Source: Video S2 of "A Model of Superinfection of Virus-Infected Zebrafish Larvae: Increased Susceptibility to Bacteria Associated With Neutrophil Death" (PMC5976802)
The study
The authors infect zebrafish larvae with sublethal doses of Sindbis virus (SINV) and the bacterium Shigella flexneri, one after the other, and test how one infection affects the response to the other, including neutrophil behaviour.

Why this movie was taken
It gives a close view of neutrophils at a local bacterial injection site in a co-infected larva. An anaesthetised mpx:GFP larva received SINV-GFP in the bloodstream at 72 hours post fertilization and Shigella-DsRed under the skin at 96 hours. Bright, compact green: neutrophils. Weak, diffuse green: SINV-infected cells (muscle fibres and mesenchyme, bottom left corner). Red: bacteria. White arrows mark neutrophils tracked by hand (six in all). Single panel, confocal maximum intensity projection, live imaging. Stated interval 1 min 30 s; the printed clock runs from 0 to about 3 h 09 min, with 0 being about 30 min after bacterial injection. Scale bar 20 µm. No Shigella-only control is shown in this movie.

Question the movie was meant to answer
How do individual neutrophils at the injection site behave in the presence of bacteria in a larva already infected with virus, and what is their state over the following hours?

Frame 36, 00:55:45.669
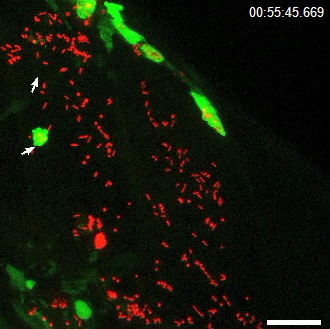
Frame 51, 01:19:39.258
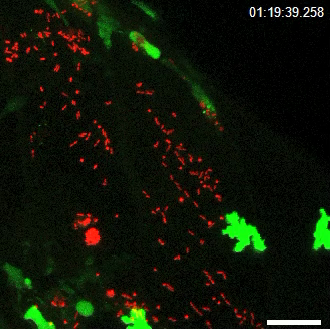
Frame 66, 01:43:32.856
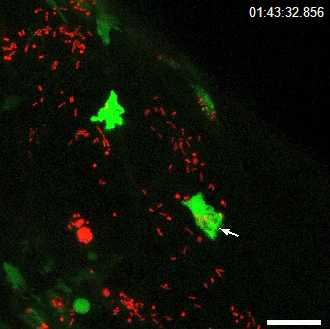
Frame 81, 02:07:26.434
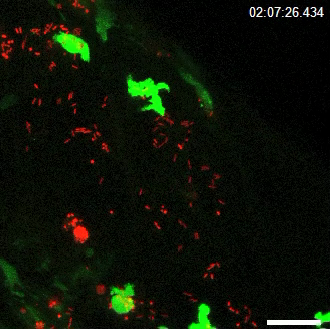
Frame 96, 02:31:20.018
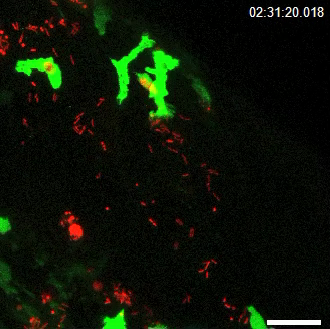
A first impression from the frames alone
Bacteria and neutrophil debris are gathered into a compact, long-lived ball with no GFP-positive cell in contact. Seen: a loose, elongated group of rods becomes a smaller, rounder, brighter ball by frame 35. Around frames 23-27 a nearby row of rods balls up and moves toward it while no neutrophil touches either. Debris from the first dead neutrophil joins later, and surrounding rods hardly move. The ball then keeps its form through repeated neutrophil contacts to the end. Inference: an mpx-negative phagocyte, probably a macrophage, could be collecting both bacteria and remains, and neutrophils would fail to take the clump because it already lies inside another cell. Alternatives are extracellular DNA or fibrin pulling the rods together, bacterial self-aggregation, or local tissue contraction.

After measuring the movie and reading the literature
Unseen cell may gather bacteria and neutrophil remains
In one infected zebrafish larva, a heap of bacteria shrinks within minutes into a smooth ball and the bacteria-laden remains of one burst neutrophil travel to it while nearby bacteria stay still, most likely because an unlabelled scavenger cell (perhaps a macrophage, not seen directly) is handling both.

The first reader noticed that, beside dying neutrophils, bacteria and the remains of a dead neutrophil are gathered into a lasting ball. The test that would settle who gathers them, a macrophage marker, is not possible here, and no cell outline could be found. What follows is one site in one larva.

The events are real. A ragged heap of rods shrinks from 353 to 206 pixels between frames 24 and 28 and becomes round. Meanwhile a short row of rods balls up and travels about 7 µm towards it with no green cell touching. The rods and green specks left by a burst neutrophil drift away, then turn and move to the same place at about 3 µm/min; one isolated rod joins. Three tracked rods nearby stay put and there is no general inward movement, so drift and contraction fail. 'Brighter' cannot be claimed because the ball is clipped. 'No green cell in contact' fails at frame 28 and late in the movie, when neutrophils touch or cover the ball and leave it in place.

Two comparisons narrow the claim. Of six neutrophil death sites in this movie, only this one shows remains travelling to a ball (the last site is followed for six frames only), and the one burst neutrophil inspected in the co-infected panel of Video S1 left its bacteria in place. In the virus-free panel a rod bundle also becomes a compact GFP-negative ball, lasting to frame 100, though neutrophils covered it when it changed. So ball formation does not need the virus, and debris transport is a single event.

Bodies that move, reverse and converge among still neighbours are best explained by a crawling cell without GFP, most probably a macrophage; this is inferred. Strands of extracellular DNA or fibrin, or help from the passing neutrophil, are not excluded. The composite later hardly moves beyond tissue drift, so a host cell would have become sedentary or dead.

The paper does not discuss this. Figure 4E prints frames with the debris and later the composite, unlabelled; supplementary Figures S1-S4 are plots. The same laboratory showed Shigella persisting in macrophages; a double-reporter study shows a macrophage packed with Shigella, then eaten by neutrophils; another shows a macrophage swallowing a bead-laden neutrophil. The likely reading is a new case of known behaviour. That macrophages store dead neutrophils' bacteria and shield them from neutrophils is untested.

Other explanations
1) Extracellular DNA, fibrin or matrix strands pulling rods together: about 12%. For: a neutrophil burst beside the heap at frame 16. Against: debris first moves away, then reverses; rods in between are not pulled; 5 of 6 death sites show no such pull; a similar ball forms in a virus-free larva, where the paper reports almost no neutrophil death. No DNA stain or DNase, so not excluded.
2) A passing neutrophil dragging or compacting material: about 10% for the whole event; may contribute. For: contact at frame 28, passage at 29, and the control bundle rounds under neutrophils. Against: area had fallen from 353 to 254 px and the row had moved by frame 27; debris moves opposite to the departing neutrophil.
3) Bacterial self-aggregation: about 3%. Neighbouring rods do not move; debris carries GFP specks.
4) Tissue drift or contraction: under 2%.
5) GFP-dim SINV-infected cell: about 3%. A dim green body beside the heap separates from it at frames 24-28; role unknown.
6) Saturation, focus or projection does not explain the lateral moves, but leaves 'brighter' and 'denser' unproven.

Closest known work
Nearest: PMC3764221 (opened): zebrafish/Shigella; macrophages take up and retain bacteria, neutrophils scavenge dying infected macrophages, unlabelled cells with pooled bacteria assigned to the other phagocyte. Same: a retained bacterial pool in a presumed macrophage. Differs: opposite direction of debris clearance, no virus.
PMC5507465 (passages opened): mpeg1/mpx double reporter; a macrophage full of Shigella rounds up, dies and is rapidly engulfed by neutrophils. Differs: here the ball outlasts neutrophil contacts.
PMC6746390 (passages opened): a labelled zebrafish macrophage engulfs a whole bead-laden mpx:EGFP neutrophil and the GFP is lost while the beads persist; neutrophil-to-macrophage transfer after drop-off of conidia also seen. Differs: beads and fungi.
Left as new: one event of bacteria-laden remains of a neutrophil moving to a bacterial ball, carrier not seen. PMC6010348 and PMC5894947 seen in search only.

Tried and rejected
First ball tracker was wrongly seeded; redone. Search for a cell shadow or outline found nothing, and no known unlabelled cell was available as a positive case, so this null is not evidence of absence. Ball areas after about frame 50 sometimes merge with the attached debris and are not used for compaction. Field-wide convergence test negative, but it loses fast objects. Integrated red as bacterial mass rejected because of clipping. Generality of debris transport tested at the other death sites and not supported: 1 of 6; centroid tracks at the right-edge and vacuolated sites are unreliable or weak in signal.

